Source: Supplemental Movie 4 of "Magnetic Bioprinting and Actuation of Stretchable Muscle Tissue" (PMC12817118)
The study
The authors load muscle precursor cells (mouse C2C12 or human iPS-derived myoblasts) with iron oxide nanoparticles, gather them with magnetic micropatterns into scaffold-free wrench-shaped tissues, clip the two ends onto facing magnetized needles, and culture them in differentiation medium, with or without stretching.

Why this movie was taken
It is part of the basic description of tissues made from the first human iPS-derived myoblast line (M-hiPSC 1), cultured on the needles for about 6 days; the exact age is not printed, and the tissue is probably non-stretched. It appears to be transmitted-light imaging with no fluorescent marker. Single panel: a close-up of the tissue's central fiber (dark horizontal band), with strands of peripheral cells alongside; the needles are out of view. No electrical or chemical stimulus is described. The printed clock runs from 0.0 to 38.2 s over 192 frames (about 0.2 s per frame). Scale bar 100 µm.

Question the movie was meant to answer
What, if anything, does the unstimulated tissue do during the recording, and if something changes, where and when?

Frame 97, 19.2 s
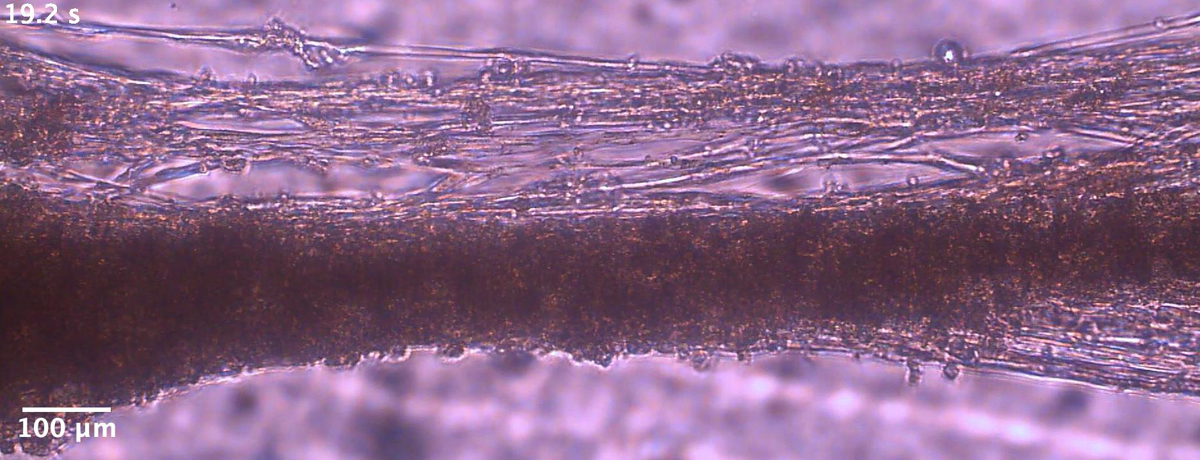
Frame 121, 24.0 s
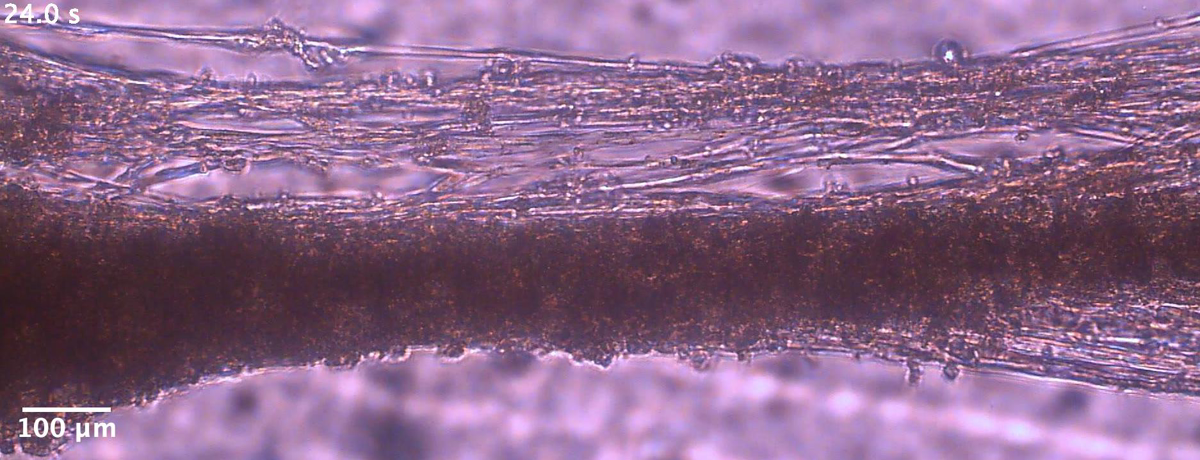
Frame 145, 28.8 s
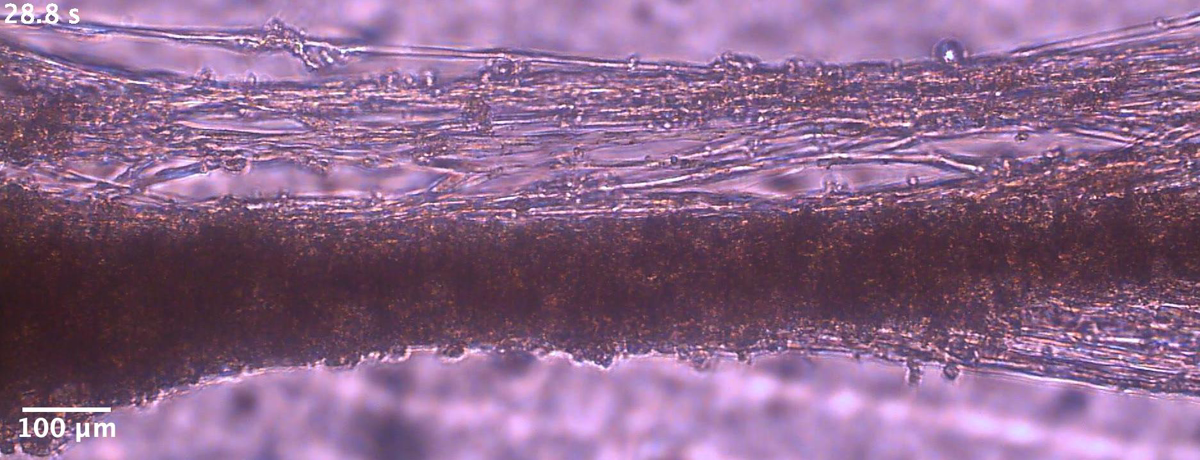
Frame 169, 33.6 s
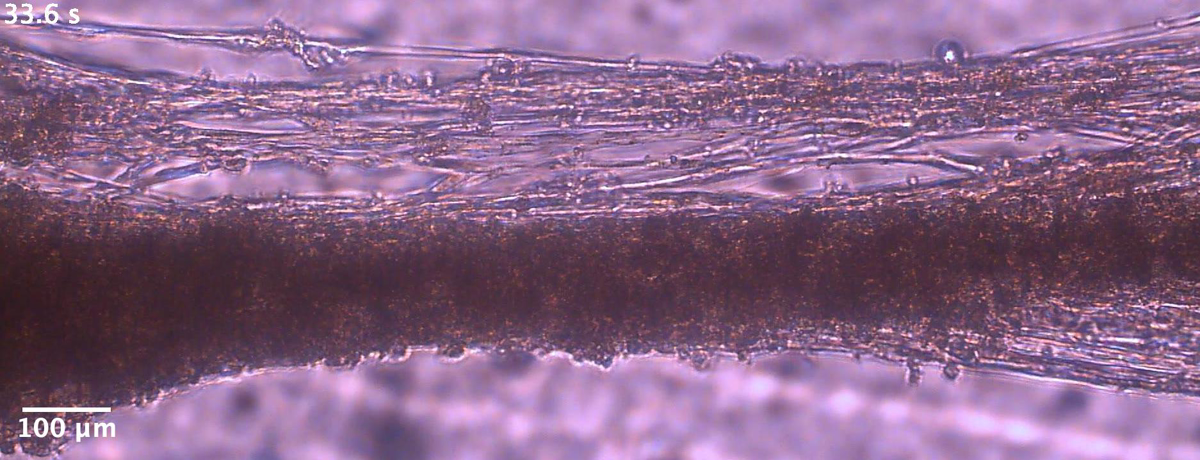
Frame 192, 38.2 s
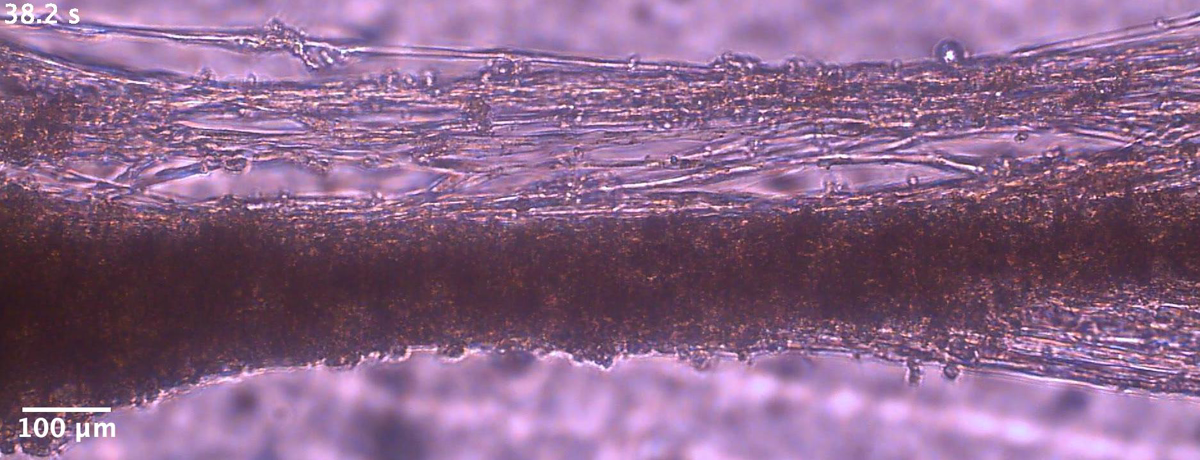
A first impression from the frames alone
Straight strands turn wavy at about 23 to 24 s and stay wavy: possible lasting local shortening or buckling. In the close-ups the strands beyond the gap tip run nearly straight in most earlier frames. They look kinked at 15.2 s, during the strong twitch, and straighten again afterwards. From about 22.8 to 24.0 s they look wavy or braided, and they still do at 38.2 s, including frames between beats. The notes followed displacement and reported no lasting shortening, so they may have missed a shape change that leaves net position almost unchanged. One inference is that active neighbours hold a shortened length and slack, silent myotubes buckle between attachment points. Another is that a contracting myotube pulls on discrete lateral attachments. Either would imply a tonic component underneath the twitches. The change starts close to the switch in rhythm. A small focus change is an alternative.

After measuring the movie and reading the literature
Strands that looked lastingly wavy are beating
The muscle strands do not turn wavy for good at 23 seconds: they looked the same before and just after that time, and from 25.6 seconds one of them straightens in each of 17 counted beats and mostly returns between them, so a few still frames can look like a lasting change.

The claim is that thin strands beyond the gap tip run straight early on, turn wavy at 22.8-24.0 s and stay so, implying lasting shortening or buckling. No other movie can test repetition, and image depth is not resolved. Within this movie the claim fails.

Enlarged, the tip strands are already braided in the first frame. In 15 of 15 frames from 113 to 127 the patch correlates at 0.985-0.997 with its earlier shape, and in none does the traced diagonal strand exceed its earlier tortuosity. The change comes at frame 129, 25.6 s, and it is a beat. Seventeen beats follow, 0.78 s apart. In 17 of 17 two of three traced strands become straighter than in any of frames 86-112, the diagonal one from 1.12 to 1.05. My own unsorted median of late frames also produced a false lasting change. Of 17 stills supplied from frame 115 on, seven are full or partial beats, among them the last one, at 38.2 s. Focus and stage movement are poor explanations.

Some measurements go against a clean return. The third strand is slightly wavier at beats. In the last beats the strand does not come fully back; the residual grows when beats follow closely (rho -0.74, 16 intervals), and at 5 frames per second the true minimum may be missed. That residual is towards straighter, so it does not rescue the claim. Why the reader saw waves before 25.6 s is an inference: an old braid taken for new.

What does change near 23 s is activity in the upper band. Twenty slow twitches, at 0.87 Hz, pull its two sides together around x=600; the last is at about 23.0 s, and a 1.28 Hz rhythm then appears at the right end. Two patches 300 px apart move apart, first within the range seen before (at most 0.54 against 0.70 px), then beyond it to a median of 1.10 px, during the fast beating. It is lengthening, not shortening, of that part. Release after the twitching, a pull from the right and a slipping attachment all remain possible; none was tested.

The paper uses this movie only to say that about half the samples contracted spontaneously by day 6; Figures 7-9 do not plot the motion. Changing sites of spontaneous activity in nerve-free myotubes are known (PMC6190753).

Verdict: no lasting waviness; a small, single and unexplained length shift in another place, of low interest.

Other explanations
1) Lasting shortening or buckling at the tip (the reader's): needs tortuosity to rise between beats; 0 of 15 frames at 113-127 and 0 of 16 later minima exceed the earlier maximum in the narrow trace, 2 of 16 in the wide one. 0.03. A held, slightly STRAIGHTER shape late on, from beats following closely, is compatible with the data and is not what was claimed.
2) Focus change: sharpness smooth, background steady. As a lasting cause 0.03; out-of-plane motion within beats is likely and not separated.
3) Stage drift or splice: 0.01.
4) Upper band, active pull or summation at the right end: segment x 720-1020 shortens only 0.06-0.09 px, but a right-end pull would also stretch the middle. 0.3.
5) Upper band, slipped attachment or creep: continued lengthening to 38 s, slower than the first relaxation (tau 2.5 s over the whole against 0.69 s early). 0.3.
6) Aliasing at 5 frames/s could hide a faster rhythm and distort the between-beat minima; not excluded.

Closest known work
PMC12817118 (source; passages opened): same movie, spontaneous contraction and detached strands, no kinetics.
PMC6190753 (passages opened), nearest known: nerve-free mouse myotubes with sites that fire sparsely or tonically, spikes starting at different sites, and later synchrony. Same: changing foci of spontaneous activity. Differs: electrical, 2D, mouse, no strand shape or length.
PMC5095645 (passages opened): rat myotubes, spontaneous action potentials and bursts with contraction, partly coupled. Differs likewise.
PMC7712960 (passages opened): human iPSC myotubes contract spontaneously and follow 0.33-1 Hz stimuli; no rhythm switch or length change in the passages read.
Others seen as search openings only.
Left as new: nothing for the waviness; for the upper band, only that a change of beating site coincides with a length shift of about 1 px, once.

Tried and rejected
Unsorted late median frames gave a false 'lasting' tip change, being a mixture of beat and rest. Resting frames chosen by a threshold on the shape measure were circular and omitted frames after 172; replaced by all 16 between-beat minima. Wide ridge tracing was unstable in frames 86-112; a narrower trace was steadier. The thick strand fails as a control. An earlier statement that the band relaxed past every earlier value before the fast beats is withdrawn: 0.54 against 0.70 px, and the size of about 1.5 µm was relative to a median of frames with beats in them; relative to the most relaxed earlier value the end state is about 0.4 px (0.45 µm) longer. First crop was of the wrong place. S6 tracking included the ACh response and is useless. Positive control: the same measures find the frame 77-78 twitch and all later beats.

